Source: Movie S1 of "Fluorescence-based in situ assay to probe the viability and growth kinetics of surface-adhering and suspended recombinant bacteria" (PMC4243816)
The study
The authors set up a two-colour fluorescence assay to follow the viability and growth of individual E. coli on material surfaces over time, and apply it to bare glass and to glass coated with DMOAC, a surface-bound quaternary ammonium compound used as a model bioactive coating, with or without serum pre-incubation.

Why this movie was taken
It is the DMOAC-coated glass without serum. The bacteria are non-fimbriated E. coli K-12 (AAEC191A pHis-GFP), so the cell body can touch the surface. Green is eGFP made by the bacteria (live marker); red is propidium iodide (3 µM in the M9 medium), a DNA stain that enters only cells with a permeabilised membrane. Overlap of the two looks yellow. Bacteria settled for about 5 min, then unattached ones were washed off. Single-panel epifluorescence overlay at 37°C; the printed clock (h:min) runs from 00:06 to 02:00, about 3 min per frame. Scale bar 20 µm.

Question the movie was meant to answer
Do the membrane integrity and growth of attached bacteria change on the DMOAC surface, and if so, when and in which cells?

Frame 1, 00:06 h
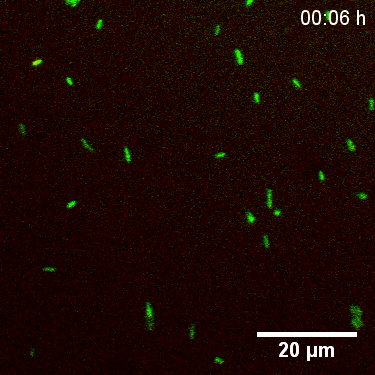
Single E. coli have just settled on glass bearing DMOAC, and almost all still hold an intact membrane barrier. Each cell is enclosed by an outer membrane, a thin peptidoglycan wall and an inner membrane, which keeps ions, metabolites and plasmid-made eGFP inside and propidium iodide out. In growing cells the rod elongates and divides at its middle. DMOAC carries fixed positive charges and a long alkyl chain. In other work, surfaces bearing such quaternary ammonium groups attract the anionic envelope and are proposed to strip its stabilising divalent cations or disturb its lipids, though the mechanism is still debated [PMC11277267]. Without fimbriae or a serum layer in between, the cell body can meet this chemistry directly, so the experiment asks whether contact breaches the inner membrane, and how soon, or whether cells go on to grow.

At 6 min, some two dozen scattered cells, mostly 2–4 µm long, show eGFP without detectable propidium. One cell, far from the central cluster, carries both signals: its membrane already admits the dye while much of its eGFP remains. It may have been damaged before landing or by early contact. eGFP brightness varies, probably through expression or focus. A few longer shapes could be predivisional cells or neighbouring pairs, and ragged ones may be loosely held and wobbling. Growth cannot be judged yet.

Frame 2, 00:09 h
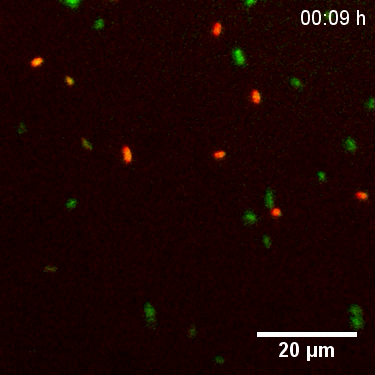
Within about three minutes, the inner membranes of many attached cells fail. Six cells that excluded propidium at 6 min are now brightly stained, another is moderately stained, and a few dim cells show faint dye that may be early entry. The cell already leaking at 6 min stains more strongly, so dye is still binding its DNA.

Most stained cells keep some eGFP and their rod shape and stay in place. This suggests that the small dye enters through defects before the much larger protein has fully escaped, rather than the cells bursting. Contact with DMOAC is the likely cause, though without a control surface here, damage from handling cannot be excluded.

Failure is cell by cell: a short cell admits dye while the longer one beside it excludes it. Differences in contact or envelope state could explain this. Dye-free cells also look dimmer and blurrier, probably from focus, so eGFP loss cannot be inferred. No growth is evident.

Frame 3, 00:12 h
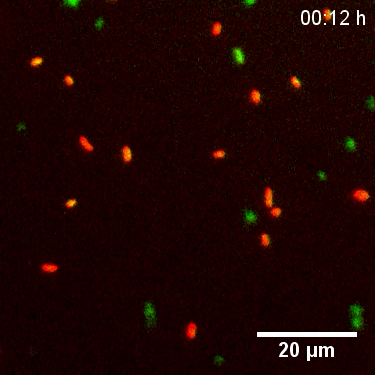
The wave of inner-membrane failure continues, and just over half of the attached cells now admit propidium. Five cells that excluded the dye at 9 min are now clearly stained, including the longer cell beside the short one that failed first, so close neighbours differed by only minutes.

Three cells with faint dye at 9 min now stain strongly, confirming early entry. Each cell goes from little or no dye to strong staining within about one frame, probably because once the barrier gives way, propidium reaches the nucleoid quickly. These three show little eGFP, but they were already dim, so leakage cannot be separated from low expression.

About a dozen cells still largely exclude the dye; one bright cell has taken on a slight mixed signal and may be starting to leak. Many of these survivors look blurred, while the stained rods are sharp. Perhaps survivors touch the DMOAC less closely or still wobble, though focus could contribute. No cell has visibly grown or divided.

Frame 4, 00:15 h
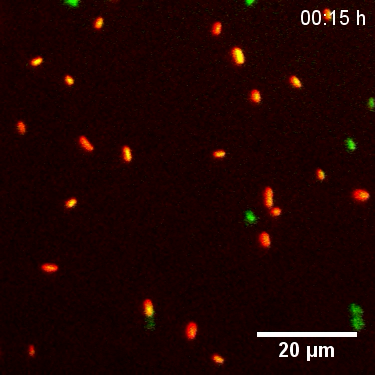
Inner-membrane failure has now spread to about three quarters of the attached cells. Six cells and one half of a long body newly admit propidium. The bright cell with a slight mixed signal at 12 min is now strongly stained, confirming that it was leaking, yet it keeps plenty of eGFP.

The long body is informative: one half stains strongly while the other still excludes the dye. In a shared cytoplasm, propidium should spread along the cell within seconds, so these are probably two separate compartments, either sisters after septum closure or touching neighbours. Each then fails on its own; uneven DNA or focus is a less likely explanation.

Several cells that were dim and ragged at 12 min are now compact, stained rods. They may have settled more firmly as they failed, which fits the idea that close contact sets the timing, though added dye brightness also sharpens outlines. Most remaining dye-free cells still look diffuse, and none has clearly grown.

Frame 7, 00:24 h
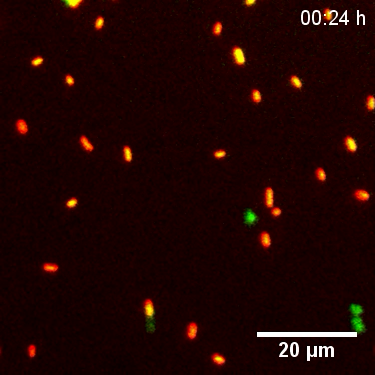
The wave of inner-membrane failure is now running down, with only a handful of bodies still excluding propidium. Two cells near one edge of the field took up strong dye by 18 min, and two partly visible cells at another edge began staining by 21 min. No further intact cell has clearly failed since. About half of the remaining intact bodies failed over nine minutes, whereas a similar share failed in three minutes earlier, so the last survivors are probably less closely exposed to DMOAC or have tougher envelopes.

One of the late-failing edge bodies is stained only in part, and the long body's dim half still excludes dye beside its stained partner. That persistence over nine minutes strengthens the case for separate compartments.

Stained cells retain eGFP and rod shape, so their walls still hold and large proteins are not rapidly lost. They do not elongate. A dye-free two-lobed body looks more clearly notched, perhaps through septation, but wobble or focus could do this.

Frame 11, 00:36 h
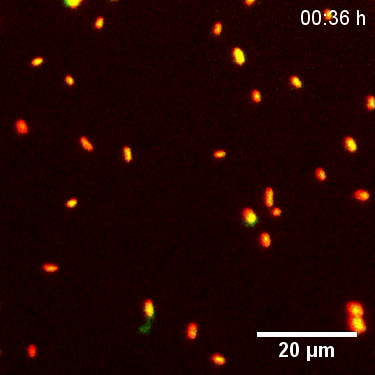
The last fully visible intact cells are breached at least in part, so inner-membrane failure is now almost complete. The diffuse survivor beside the small cluster stains strongly by 27 min, within one frame, but its dye sits some 0.6 µm to one side of its eGFP, much further than in ordinary stained rods. Part of that eGFP therefore probably belongs to a second, unbreached compartment.

In the two-lobed body, one lobe begins admitting propidium at 27 min and is clearly stained by 30 min, while its partner still excludes the dye. The partner begins at 33 min, and both are bright by 36 min. A delay this long argues against shared cytoplasm: these are sisters with a closed septum, or touching cells, each breached separately. The first lobe's dye roughly doubles again at 36 min, so uneven overlap within the lobes may mean rocking or further cells lying side by side.

The long body's dim half still excludes propidium, has lengthened from roughly 3 to nearly 4 µm, and now swings to an angle against its fixed, stained partner. This independent movement supports separate cells and suggests loose tethering, so poor contact with DMOAC may be what spares it; the lengthening could be growth or tilt. At the field edge, another body keeps a dye-free part. Stained cells retain eGFP and do not grow.

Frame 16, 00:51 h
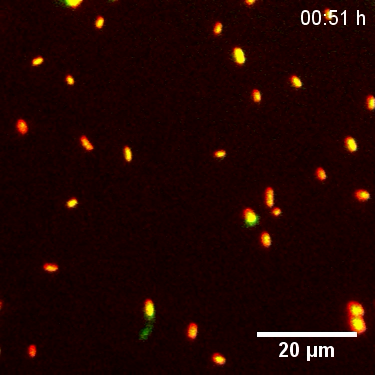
The population has reached a plateau: nearly every attached cell already has a breached inner membrane, and the one apparent new failure comes late. A body only partly visible at the field edge, showing faint eGFP without dye until 48 min, shows propidium at 51 min. It is too cut off to exclude movement of a stained part into view.

The long body's dim half is the exception: it excludes the dye, keeps changing its angle against its fixed, stained partner, and lengthens steadily, from nearly 4 µm at 36 min to about 5 µm now. Its intact barrier apparently still supports growth, though tilting toward the focal plane could add length. Poor contact with DMOAC remains the likely reason it is spared.

The late-failing cell beside the small cluster keeps an eGFP-bearing fringe with little dye. This could be a second, loosely held compartment, or a cell end lacking DNA.

Stained cells keep their length, position and eGFP. In the study's companion film, on the same coating covered with serum, cells exclude propidium and lengthen by roughly a third to two thirds over these 45 minutes, so here growth has stopped along with barrier failure, without lysis.

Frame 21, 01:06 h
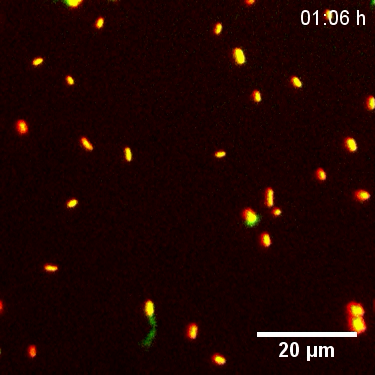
The one clear survivor keeps growing, by all appearances. The long body's dim half, still free of propidium, extends fairly steadily from roughly 5 to 7 µm over 15 minutes while its stained partner does not lengthen; it was only about 3 µm at 24 min. It now bends between two segments, which may mean it is dividing into daughters that remain end to end. Since it swings, some of the apparent lengthening could come from tilting into the focal plane, but a trend held for 40 minutes favours real elongation. Growth needs an inner membrane that can hold a proton gradient and turgor, so this fits a cell whose barrier stayed intact. It also fits killing by contact: anchored to its dead partner, the survivor probably has much of its envelope away from the DMOAC.

A dye-free, eGFP-bearing body appears at a corner of the field; it may have grown or drifted into view. The late-failing cell beside the cluster keeps its dye-free fringe. All other fully visible cells stay stained, unlysed and without growth, retaining eGFP.

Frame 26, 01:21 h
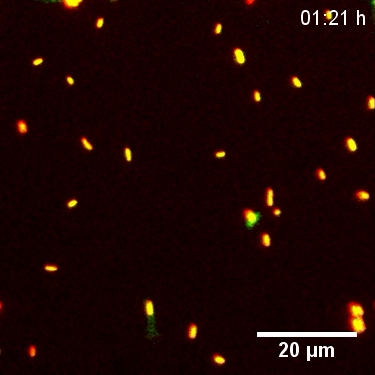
The survivor attached to its stained partner loses visible length, so its last apparent growth needs caution. From about 7 µm and bent at 66 min, it falls back to roughly 5 µm by 72 min, then stays diffuse and near that length, still excluding propidium. Either the outer segment separated as a daughter and was carried off, or the flexible pair tilted away from the glass. No departing cell is seen. The steady lengthening since 24 min still favours real elongation, but does not prove it.

The dye-free fringe beside the cluster's late-failing cell now spreads as two short lobes. Its changing shape favours a separate, loosely held cell over a DNA-poor end of the stained one. At the field edge, a dye-free eGFP extension beside a stained body reaches further, through growth or swinging.

The remaining cells keep their eGFP and length. Their propidium signal has faded by about a fifth since 36 min; with eGFP undiminished, repeated exposure or slow loss of DNA is a likelier reason than recovery. Intact barriers therefore persist mainly in mobile cells tethered to dead ones, consistent with contact-dependent killing.

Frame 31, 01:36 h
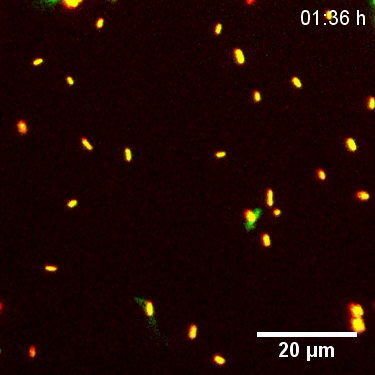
The few cells with intact barriers now appear to be increasing in mass around their dead partners, while the contact-killed population stays static. On the long body, a dye-free extension appears at the opposite end of the stained cell. It is barely visible at first, then emerges over about nine minutes to reach some 3 µm, while the original dye-free tail persists, thin and diffuse. The living material probably now consists of two daughters, or a chain pinned near its middle. The outer segment I thought might have been carried off at 72 min could instead have folded back over the stained partner.

Beside the cluster, the dye-free cell's two lobes gradually lengthen into a V spanning about 5 µm, up from roughly 3.5 µm, as expected if it is growing and perhaps dividing. Similar gains at two sites make growth more convincing, though tilt still contributes, and no septum is resolved.

No survivor admits propidium. Stained cells retain eGFP and length, without recovery or lysis.

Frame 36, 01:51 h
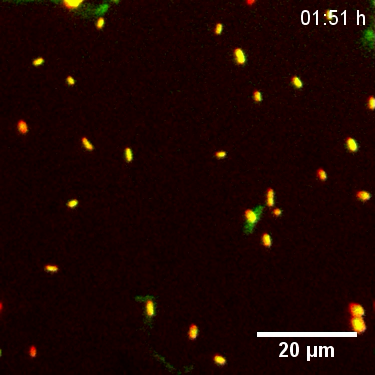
The few survivors are now growing convincingly, while the contact-killed majority stays static. From the stained half of the long body, a thin dye-free chain or filament comes into view between 1:39 and 1:45. It curves through roughly 15 µm, with a shorter dye-free segment still at the other end. Tilting a 5 µm cell cannot produce that length, so the loss at 72 min was most likely the chain swinging out of focus, not a daughter leaving. A drifting chain lodging here is less likely, because at 1:45 faint eGFP links it to the anchored cell. From 3 µm at 24 min, through 7 µm at 66 min, this length would need a doubling about every 35 to 40 minutes. Cells in the companion serum film take about an hour, so part of the chain may have been hidden out of focus earlier. Its patchiness may mark separate daughters or focus.

Beside the cluster, the dye-free V straightens and reaches about 6 µm. Further dye-free bodies appear at the field edges, by growth or drift.

Offspring that stay joined to a dead anchor are probably held off the DMOAC, so intact barriers can support repeated growth. Stained cells neither elongate nor lyse.

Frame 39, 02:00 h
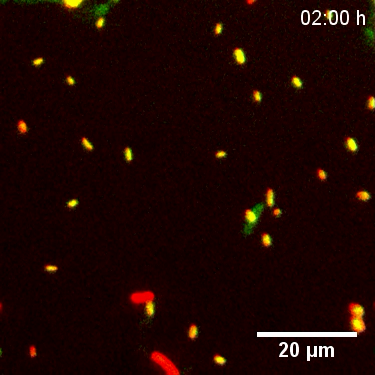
The survivors' own offspring now lose their membrane barrier, so the DMOAC is probably still active after two hours. In the chain from the long body, a segment of 3–4 µm that excluded propidium at 1:51 stains strongly at 1:54, and its neighbour follows at 1:57, making a stained stretch of about 7 µm. By 2:00 the separate segment at the anchor's other end, nearly 5 µm long, fails too. This stepwise failure argues that the chain is at least partly divided into closed daughter cells, not one filament.

Growth probably brought these daughters down onto the coating: each becomes sharply outlined as it fails, although bright dye also sharpens edges. They outshine the early casualties mainly because the dye in those has faded by at least a third; when freshly stained, the early cells were nearly as bright. The chain keeps its faint eGFP at first and about half of it by 2:00, but the segment at the anchor's other end loses nearly all of its eGFP within the three minutes in which it stains, so its breach may be large enough for protein to escape.

The dye-free cell beside the cluster, the thin tail below the anchor and some edge bodies remain intact. Contact-killed cells neither recover nor grow.

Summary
The inner membrane of *E. coli* keeps eGFP in and propidium out, and sustains the gradients that growth needs. DMOAC's fixed cationic, alkyl-bearing groups probably disrupt this barrier where the envelope touches them. At 0:06 nearly all attached cells exclude propidium. By 0:12 just over half admit it, by 0:15 about three quarters, and by 0:36 almost all. Each cell usually goes from little dye to strong staining within about one frame, and closely paired cells can fail minutes apart. Stained cells keep eGFP and shape to 2:00, while their dye signal slowly fades by about a third, so they are permeabilised without bursting, and they do not grow.

A few dye-free cells, loosely held beside stained ones, persist. One lengthens steadily from about 3 to 7 µm between 0:24 and 1:06, then drops partly out of view. Gains at two sites by 1:36 and a chain spanning roughly 15 µm by 1:45 make growth convincing. Between 1:54 and 2:00, segments of that chain, and the one at the anchor's other end, admit propidium, so killing continues as offspring probably reach the coating.

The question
Yes: membrane integrity is lost early, and growth stops in the affected cells. The 0:06, 0:15 and 0:36 frames show the barrier failing in nearly all attached cells, mostly within the first ten minutes of recording. The 0:51 to 2:00 frames show that stained cells neither elongate nor divide. The exceptions are dye-free cells tethered to dead ones, whose growth is suggested from 0:24 and clearest from 1:36 to 1:51, and some of their offspring fail from 1:54.

The movie answers when and in which cells clearly, but the cause only partly. It contains no control of its own. In the study's companion film, three cells on serum-covered DMOAC exclude propidium for two hours and lengthen two- to threefold, which points to exposed coating, not dye or imaging, though three cells are few and bare glass is not shown. Poor contact as the reason for survival is inferred from mobility and blur.

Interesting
1. Survivors grow while attached to dead partners. Dead cells may act as spacers that hold offspring off the DMOAC, letting a colony start on a killing surface. I am moderately confident of the growth, less so of the shielding. Confocal stacks or TIRF could measure each cell's distance from the glass, and pre-coating with dead cells should raise survival.

2. Permeabilised cells differ in what they retain. Early casualties keep eGFP for almost two hours, which fits small breaches; in other work a surface-anchored quaternary ammonium appeared to make only small holes in *E. coli* [PMC9796750]. The chain segments that fail from 1:54 keep faint eGFP at first, but the one failing at 2:00 loses nearly all of its eGFP within three minutes, so a larger breach is possible. This rests on one cell whose eGFP was already faint. Faster imaging of separate channels, with fluorescent proteins of different sizes, would measure the breach.

3. Joined compartments fail separately, for example the two-lobed body at 30 and 36 min. Closed septa probably isolate sisters, though some pairs may merely touch. I am fairly confident they are separate compartments. A membrane dye plus FRAP of eGFP across the junction would test this.

